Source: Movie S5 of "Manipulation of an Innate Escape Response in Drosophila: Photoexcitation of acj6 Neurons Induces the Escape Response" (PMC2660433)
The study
The authors express the blue-light-gated cation channel Channelrhodopsin-2 (ChR2, fused to YFP) in chosen muscles or neurons of larval and adult Drosophila melanogaster, and test how light then affects physiology and behaviour. One driver is acj6-GAL4, active in primary and secondary olfactory neurons and in some neurons of the central brain and ventral nerve cord.

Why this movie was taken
It shows the behaviour of adult females carrying acj6-GAL4 and UAS-chr2::yfp. ChR2 needs the cofactor all-trans retinal (ATR), given in the food; whether the movie also includes flies without ATR is not stated. In the assay, a single fly aged 7-12 days received 15 s of bright light (about 0.2 mW/mm2 blue plus about 1 mW/mm2 white), three times; whether the movie follows this exact schedule is not stated. Single camera view of whole flies, no fluorescence readout: the first frame is dark, the last brightly lit and partly saturated, so brightness and colour reflect the lighting. No clock or scale bar; frame interval not given.

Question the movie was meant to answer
Does the behaviour of these flies differ between dark and light, and if so how?

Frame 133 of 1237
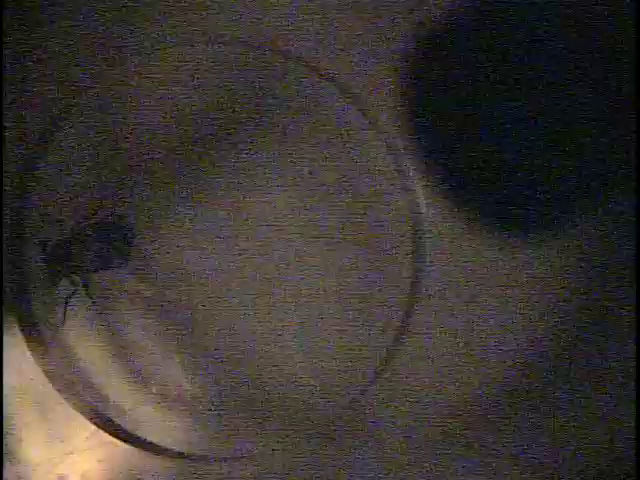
A single adult fly, with its nervous system intact, is resting or moving slowly in a small round chamber in near-darkness; one frame cannot say which. It appears as a compact dark body near the chamber wall, with thin legs reaching toward the surface below, so it seems to be standing rather than in flight. Its wings and antennae cannot be resolved.

The title card just before it names this the control: acj6-GAL4 and two UAS-ChR2 copies, without supplementary retinal. The driver puts ChR2 into olfactory receptor neurons, their second-order partners, and some neurons of the central brain and ventral nerve cord. With retinal bound, ChR2 opens in blue light and lets cations in, depolarizing its host neurons without any odour. In this fly most of the protein should lack its chromophore and pass little current, apart from any retinal already in the body. Because the driver also reaches the central brain and nerve cord, a response in retinal-fed flies would not have to be an olfactory one.

For now the light is low, apart from a glow outside the chamber, so this serves as the baseline. The fly also sees with its own eyes. Whatever it does in bright light should mainly show ordinary vision, startle and spontaneous activity.

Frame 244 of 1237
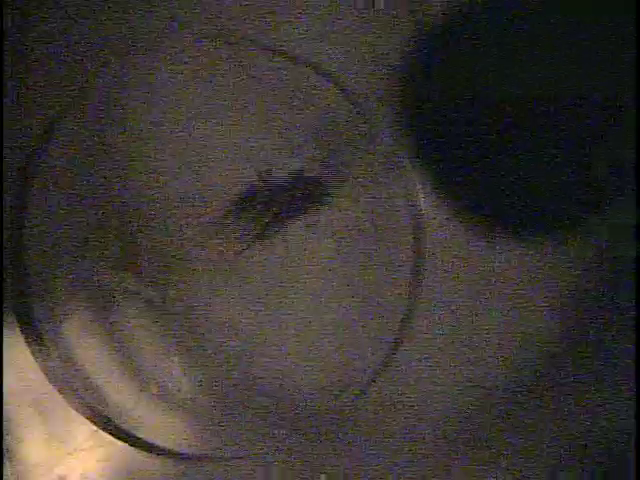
The fly is active without the bright stimulus: it leaves the chamber wall, crosses to the middle, stands there for a while, then sets off again. This settles the earlier uncertainty between resting and slow movement. During the pause its head, its outstretched legs and the wings folded back over the abdomen are distinct, and its place hardly changes. In the current frame the body is smeared along its length and slightly further forward, as expected if it has started to move. The folded wings and spread legs during the pause suggest it walked, although the steps themselves are not resolved.

The lighting stayed low throughout, so ChR2-driven depolarization is unlikely to have caused this. Flies generally alternate walking and stopping on their own, with descending brain neurons gating leg circuits in the ventral nerve cord; that probably applies here. Movement alone therefore cannot count as a light response: it would have to differ from this stop-and-go baseline in timing, speed or form.

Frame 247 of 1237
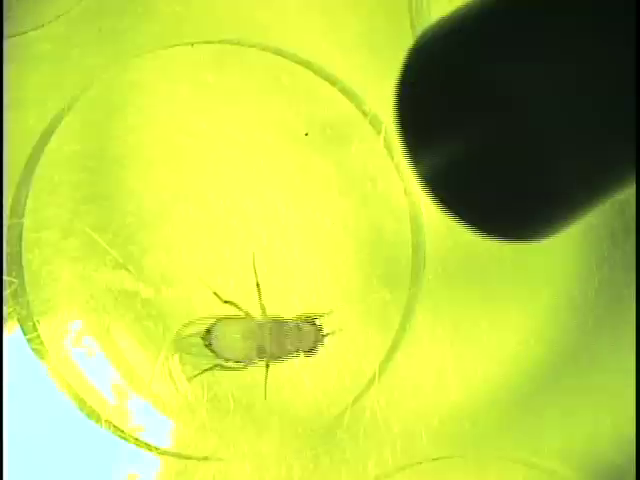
The bright stimulus has now come on, and the main system it should act on in this fly is the compound eye: without supplementary retinal, most ChR2 in its acj6 neurons should stay unresponsive. In retinal-fed animals the channel conducts within milliseconds, so olfactory, central brain and nerve cord neurons could depolarize almost together; here any such current should be weak.

Across the switch the fly appears about a body length away, displaced mostly sideways, yet its head points in nearly the same direction. Its wings are folded over the abdomen and several legs are splayed, so it is not flapping in this frame. A sideways shift this large over three frames fits forward walking poorly. A jump could explain it, but so could a cut in the recording: the lit scene is at its full brightness at once, and no take-off or travel is visible. It cannot be called a response to light.

The useful evidence comes next: whether the fly freezes, walks, jumps or loses coordination while the light stays on.

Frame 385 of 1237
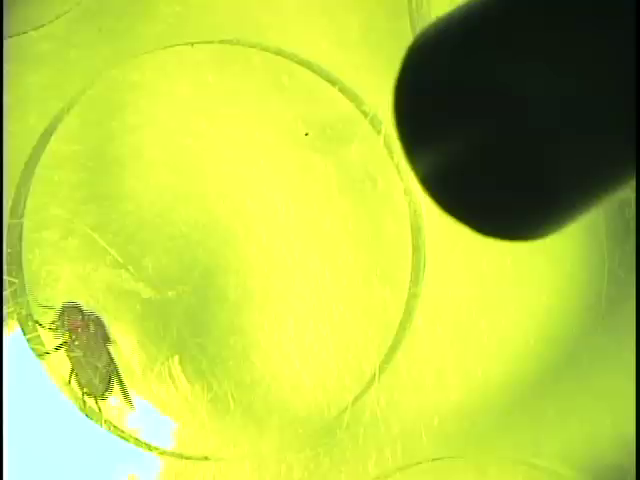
The fly, fed no supplementary retinal, keeps coordinated control of its legs while the light is on and gives no sign of escape. At first it stays almost where it was, shifting its legs and slightly turning its body. It then reaches the chamber wall, turns around, and stands there with its forelegs reaching down the wall and its wings folded, nearly motionless for a stretch. After that it moves along the wall in small advances, and travels farthest in the last stretch. It never covers more than about a third of a body length in three frames, and no take-off or convulsion is visible.

Following edges is common in undisturbed flies, and leg touch and vision probably help guide it. Descending brain commands and leg circuits in the nerve cord must therefore still be working together. With little chromophore for its ChR2, the brief stay, walking and pausing are best read as visual reaction or another stop-and-go cycle like the one in the dark. They set the reference for light alone: bright light by itself need not make a fly of this genotype run or jump.

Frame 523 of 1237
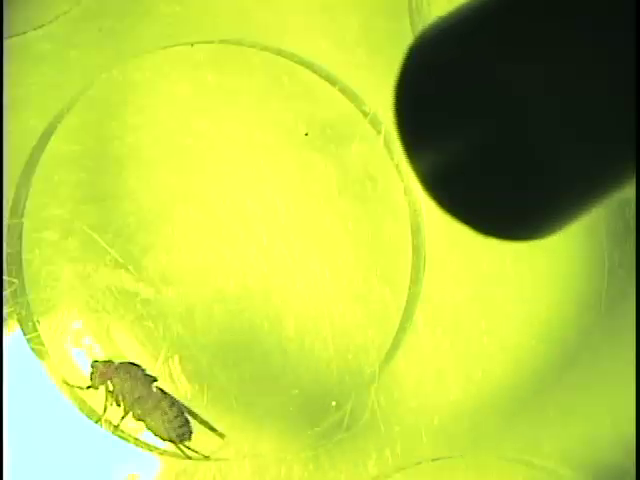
The control fly keeps walking while the light stays on, sampled in a new place each time. It follows the wall around roughly half the chamber, turns off it, crosses the open middle and reaches the far wall, then continues along that wall almost to where it began. It is slowest around the two turns and fastest in the crossing, where it covers about half a body length in three frames. Its wings stay folded and its legs spread, so steering and leg coordination remain intact.

During the crossing the pale, unbanded abdomen is probably the belly, which would put its feet on the surface nearest the camera.

This stretch is more continuous than the stop-and-go seen in the dark, but with no supplementary retinal it is unlikely to be driven by ChR2. Visual arousal, or simply a longer walking bout, explains it better, and the dark sample is short. The whole excursion is ordinary stepping: no sudden displacement or take-off interrupts it.

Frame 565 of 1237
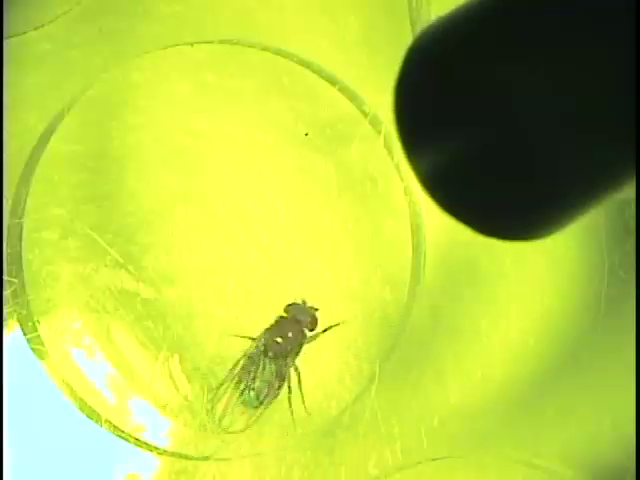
The control fly stops and then restarts while the light stays on, so light alone does not force it to walk. It holds one posture on the wall for nearly half of the interval. Then its forelegs and head shift, its body pivots slightly, and it swings quickly off the wall, ending about a body length into the chamber with its head pointing away from the wall. Its back and folded wings now face the camera, so it has probably stepped from the wall onto the surface farther away.

This pause weakens my earlier contrast between continuous walking in light and stop-and-go in the dark: both now include stops. Leg adjustment before a fast turn fits an organised change of motor programme, with descending brain neurons probably re-engaging the nerve cord's leg circuits. The lighting shows no matching step, so the restart was probably internally generated. Even this swing, its fastest movement in the light, covers only about half a body length in three frames, within the range of its earlier walking.

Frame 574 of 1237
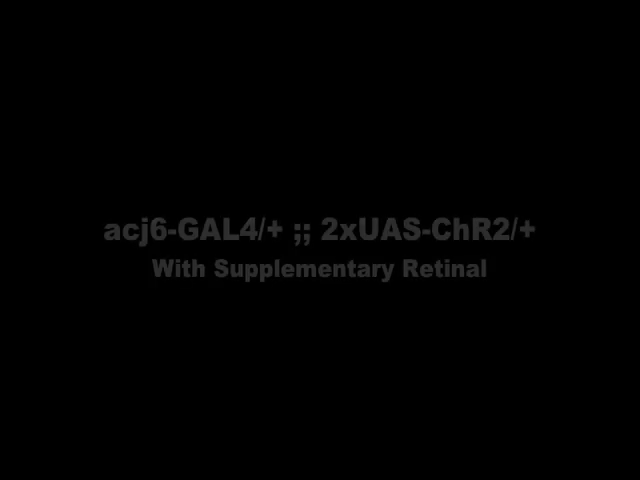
No fly behaviour is visible here: a title card introduces flies with one copy of acj6-GAL4, two UAS-ChR2 transgenes and supplementary retinal. The darkness belongs to the title, so it says nothing about how the first fly behaves when the light goes off.

The card completes the comparison. The first fly had the same genotype without supplementary retinal, so most of its ChR2 lacked the chromophore and should have passed little current. Its walking, turning and pausing in light show what vision and spontaneous leg commands produce, with at most weak ChR2 activity from retinal already in the body.

In the retinal-fed fly, light should depolarize the acj6 neurons. A behaviour tied to light onset and absent from the first fly would point to ChR2 rather than vision alone.

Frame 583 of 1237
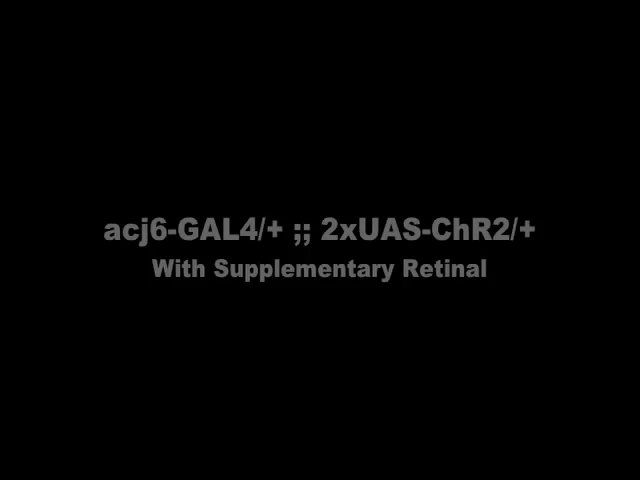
No fly is visible over this interval; only the title for the retinal-fed group becomes clearer, so there is no new evidence about behaviour or about ChR2 activity.

The genotype does add one point. The notation places acj6-GAL4 on one X chromosome opposite a normal X, so these females should keep at least one intact copy of acj6. In other work this gene encodes a POU-domain transcription factor that helps olfactory neurons choose their odorant receptors, and its loss impairs odour-evoked jumping. The olfactory circuit is therefore probably close to normal even if the driver insertion disturbs the gene. The two UAS-ChR2 copies should raise channel expression, and the added retinal should make more of that channel light-sensitive. Whether the resulting depolarization is enough to change behaviour remains to be seen when this fly appears, first in the dark and then in light.

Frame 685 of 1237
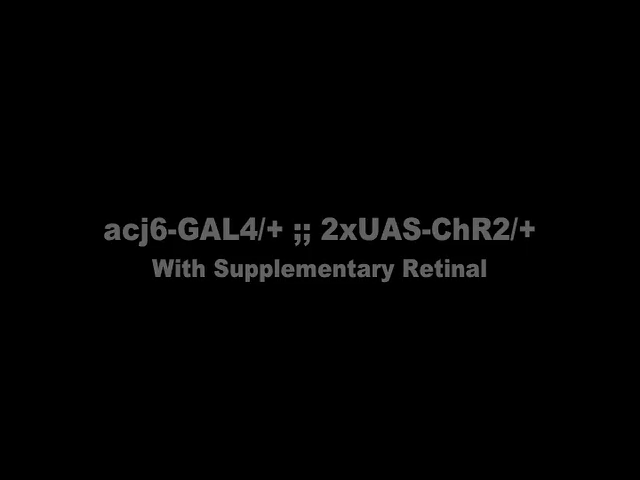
No fly is in view; the title for the retinal-fed group brightens and fades again, so this interval adds nothing about behaviour or ChR2 activity.

One earlier inference needs softening: I said that a light response absent from the first fly would point to ChR2 rather than vision alone, but retinal feeding could also affect vision. Fly rhodopsins use a related chromophore, 3-hydroxyretinal, which the animal makes from dietary carotenoids or retinoids, and in other work flies starved of these precursors have little rhodopsin and poor light sensitivity. On ordinary food the eyes are probably already well supplied, so any visual gain should be small. Still, the cleanest control would be a retinal-fed fly lacking either the driver or the channel. Without it, the form of the response matters: an abrupt, stereotyped action at light onset would fit synchronous depolarization of acj6 neurons better than a modest rise in walking, though visual startle could also be abrupt.

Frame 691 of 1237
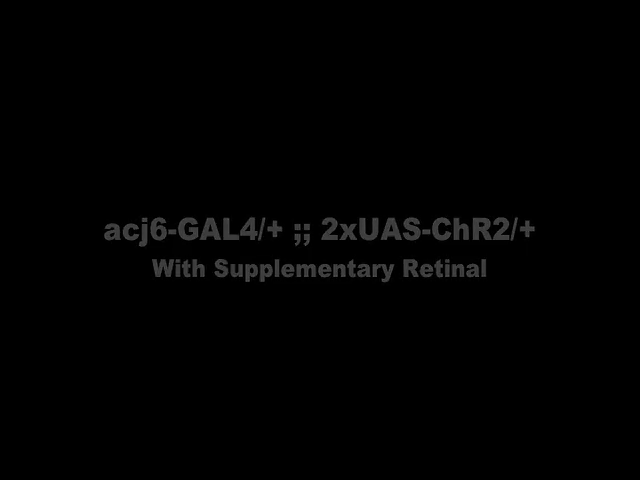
No fly is in view; the title for the retinal-fed group is only fading out, so the interval says nothing new about behaviour or about ChR2 in the acj6 neurons. The comparison still rests on the fly to come: its walking and pausing in the dark must be seen first, because retinal-bound ChR2 should stay mostly closed there and leave behaviour close to that of the first fly.

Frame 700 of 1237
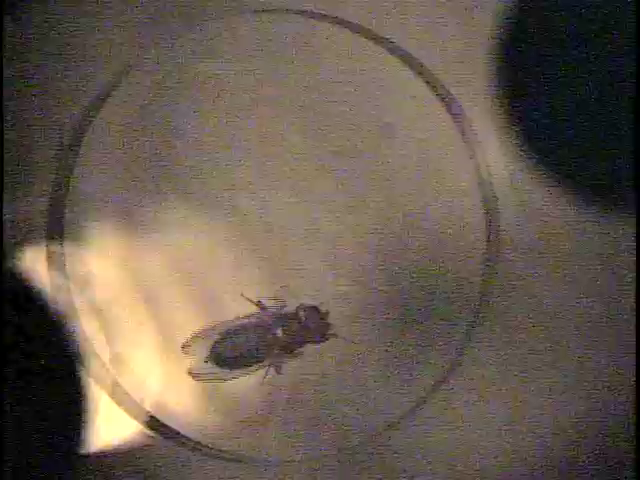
The retinal-fed fly is now in view, standing on its legs in the open part of the chamber rather than at the wall. This is probably its pre-stimulus baseline: the field is dim and grainy, with only a warm glow at one side, so most of its ChR2 should be closed even though retinal is available to form working channels. If so, its acj6 neurons should be firing mainly from their normal inputs and spontaneous activity.

The fly's legs are spread to the sides and its wings are swept back, parted slightly beside the abdomen, with no sign of flight or collapse. Retinal feeding and ChR2 expression have therefore not abolished basic posture. Its position barely changes across the two adjacent frames; comb-like wing edges hint at slight movement between video fields, but do not establish walking. A longer dark stretch is needed before its response to light can be judged.

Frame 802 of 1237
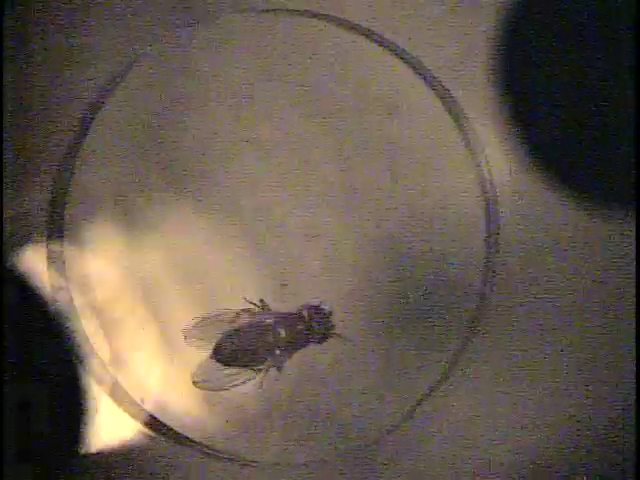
The retinal-fed fly stays in one place in the dark, probably grooming its wings and the rear of its body with its hind legs. Its head and thorax hardly shift, while thin, quickly moving parts, most likely hind legs, work beside and behind the abdomen, first against one wing. That wing then swings out and is held away from the body, and the finer motion appears along the opposite wing. The fast strokes are split between video fields, so single leg sweeps cannot be followed. The parted, comb-edged wings I noted earlier probably belonged to this same bout.

In other work, bristle mechanosensory neurons and nerve cord circuits drive such sweeps while the other legs hold the body up. With the light still low, ChR2 is unlikely to be causing it. This fly's baseline is therefore stationary and active, unlike the first fly's stop-and-go walking, though one fly of each cannot show an effect of retinal. A switch from grooming to walking at light onset would be readily visible.

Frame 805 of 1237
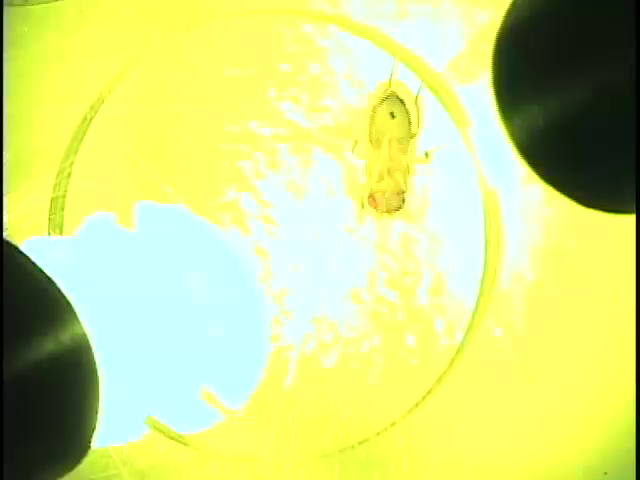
The bright stimulus is now on, so ChR2 carrying the supplied retinal should be opening and depolarizing this fly's acj6 neurons, while its eyes receive the same step of light. The grooming posture is gone: the fly is well over a body length away, turned by about a quarter circle, with its head toward the open chamber and its long hind legs stretched back toward the wall. Comb-like edges along the abdomen and head suggest its body is moving at this instant, but whether it is walking or swaying cannot be told.

A jump could carry a fly this far in three frames, and acj6 olfactory activation might trigger one. But no take-off or path is visible, the lit scene is at full brightness at once, and the first fly, which had no supplementary retinal, also shifted abruptly at its switch. An edit in both sequences is therefore the simpler explanation, and the loss of grooming cannot be timed to the light either. What this fly does next, under steady light, is the informative comparison.

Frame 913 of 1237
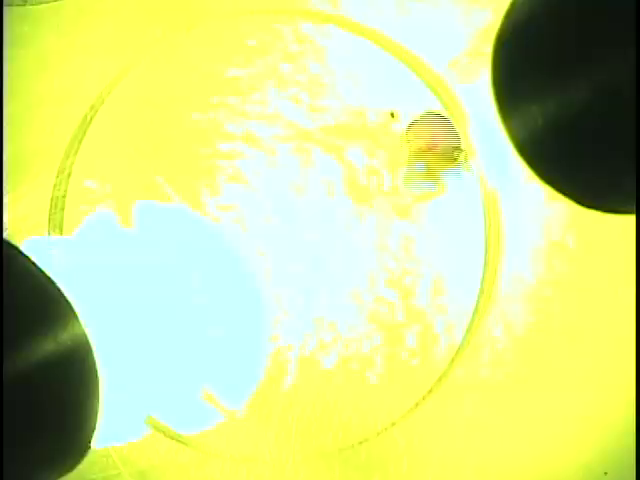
The retinal-fed fly now alternates brisk walking with sudden leaps from one part of the chamber to another, quite unlike its stationary grooming in the dark. It first loops through the open chamber and back, legs spread, at up to about half a body length per three frames. Then it is displaced about one and a half body lengths toward the lamp between two samples. Glare hides it briefly beside the lamp before it dashes back to the opposite wall, where it almost stops. From there it shoots nearly to the lamp and returns about two body lengths to the wall, all within six frames.

Under the same kind of light the first fly never exceeded about half a body length in three frames. Displacements two to four times larger, starting and ending in slow movement, are probably jumps, although the leg push and any wingbeats are not resolved. In other work odours can trigger a jump reflex (PMC2409174), and giant fibre neurons can drive the jump and flight muscles with a single spike (PMC6469880). ChR2-depolarized acj6 neurons could be recruiting such an escape programme, by olfactory or other central routes. Visual escape or individual difference cannot be excluded, and the lights-off period is still needed.

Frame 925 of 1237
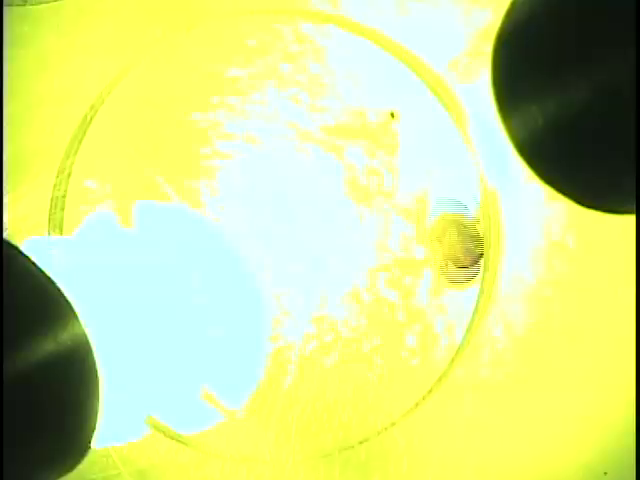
Having just landed back at the wall, the retinal-fed fly returns at once to walking along it, without settling into a pause. After a brief shift back the other way, it follows the wall for about one body length, faster in the second half. Its body looks foreshortened, so it is probably on the wall itself, seen nearly end-on. In the current frame a translucent edge, probably the wings, trails the body, which fits head-first running. The strong split between video fields shows that it is moving within a single frame.

Touch from the legs probably guides this edge-following, as in the first fly, so wall-following does not separate the two. This pace is also within the first fly's range. What sets this fly apart is the sudden, jump-like displacement just before, and the quick return to coordinated stepping afterwards: a brief ballistic action inserted into walking, rather than a seizure or a general loss of control. ChR2 depolarization of acj6 neurons could be triggering those actions intermittently, but visual escape or individual difference could too.

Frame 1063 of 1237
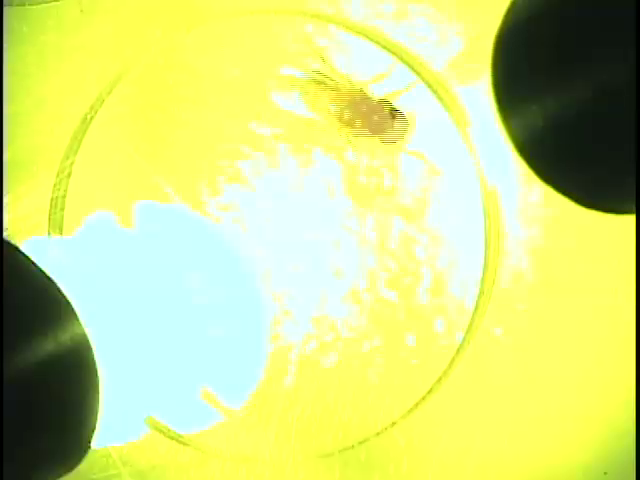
The retinal-fed fly now shows bursts and rests rather than steady running. It leaves the wall, then stays in one place beside it for roughly twenty frames, pivoting. It walks to the lamp, crosses the chamber fast, and slows at the opposite wall. Then, from almost standing, it is displaced about two and a half body lengths to the wall beside the lamp within three frames, and is nearly at rest again by the next sample. After shifting a little way inward it stands motionless for several frames with wings folded. It walks back to the far wall, slows, leaps again by over a body length, and walks on.

The long displacement is about five times the control's largest. If the video runs near normal rate, it is also faster than the 34 mm/s limit reported for flies walking on walls or ceilings (PMC4211655). It is therefore best read as a jump or very short flight, although the take-off itself falls between samples.

This pattern fits ChR2 in acj6 neurons repeatedly pushing escape circuits over threshold, with walking and stillness between discharges. Going to and from the lamp fits poorly with steady attraction or avoidance. Visual escape and individual difference remain possible.

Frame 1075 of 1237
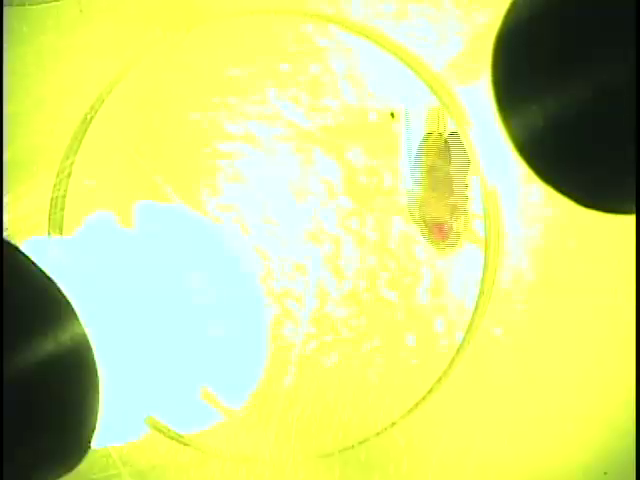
The retinal-fed fly meets the chamber wall and steers along it instead of turning back, so its leg coordination still works under the light. It approaches head-first, closes the remaining gap with its forelegs reaching toward the wall, then pivots by roughly 60 degrees until its body lies beside the wall, legs on that side still extended to it. The swing is concentrated in the middle of the interval. The body looks shortened during the approach and full length afterwards, which fits tilting and levelling rather than a hop.

Leg touch, along with vision, probably triggers such a turn, with descending brain neurons setting different stepping on the two sides. Wing edges now show on both sides of the abdomen, split between video fields, so the body is shifting or the wings are parting slightly; flapping is not established.

Net progress is only about a body length, slower than the crossings. Any ChR2 drive therefore probably adds to walking without overriding sensory steering, and the first fly also followed walls.

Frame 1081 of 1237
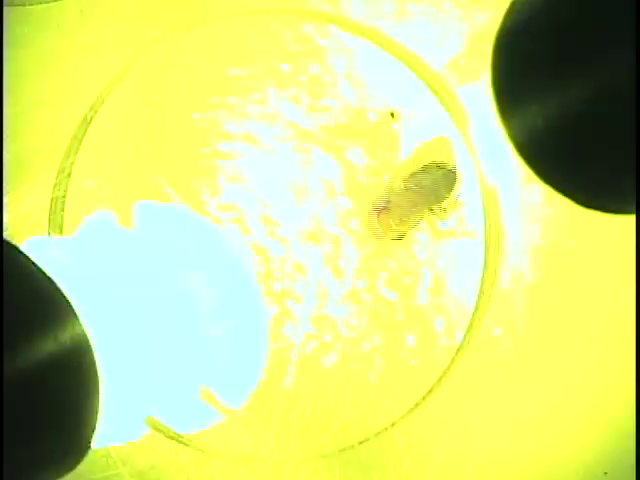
The retinal-fed fly gives up the wall almost as soon as it has met it, so wall contact redirects its movement without holding it there. It first slides a little farther along, in near profile, with the legs reaching the wall and the wings and back facing the open chamber. The head then swings inward, fastest in the second half, while the abdomen stays near the wall. Overall the body rotates by roughly 50 degrees, with some legs still extended toward the wall.

Because the legs and wings lie on opposite flanks, this is probably a pitch away from the wall rather than a flat turn: a step-off or the start of a push-off. Flight or a jump is not established. The wing edges I saw on both sides last time more likely came from a moving body sampled twice than from parting wings.

Such brief contact fits frequently triggered turning, perhaps with ChR2-driven acj6 activity biasing descending commands, but the lighting does not step here, so this turn cannot be tied to it.

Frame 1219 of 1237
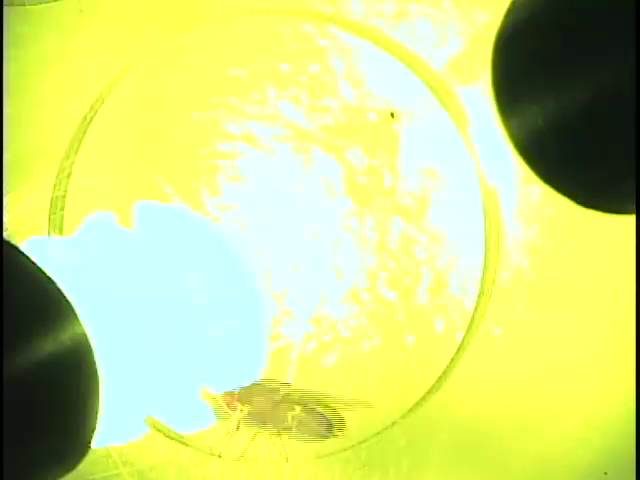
The retinal-fed fly leaps several more times, then drops into a long stationary bout. Leaving the wall, it is displaced about a body length within three frames, its outline split into two faint images, so the push-off I considered was probably real. It returns to the wall, holds there, turns inward, and shoots across to the lamp and back. Twice in the upper open chamber its outline is doubled into separate lobes, with a possible wing opening, and between these it almost stops. Finally it is thrown nearly three body lengths, in two steps, down beside the lamp.

It arrives belly toward the camera, with abdomen curled and legs drawn over the thorax. There it stays for about forty frames, moving mainly its legs and abdomen. It has probably landed badly on its side or back, though clinging to the near surface would look similar. It then rolls to profile with legs on the wall and wings swept back, as if righting itself.

The control showed no such displacement. Intermittent ChR2-evoked escape discharges in a closed chamber, with imperfect landings, would produce this mixture of leaps and stops; channel sag or circuit fatigue could lengthen the stop. Without a lights-off period shown so far, visual escape and individual difference remain possible.

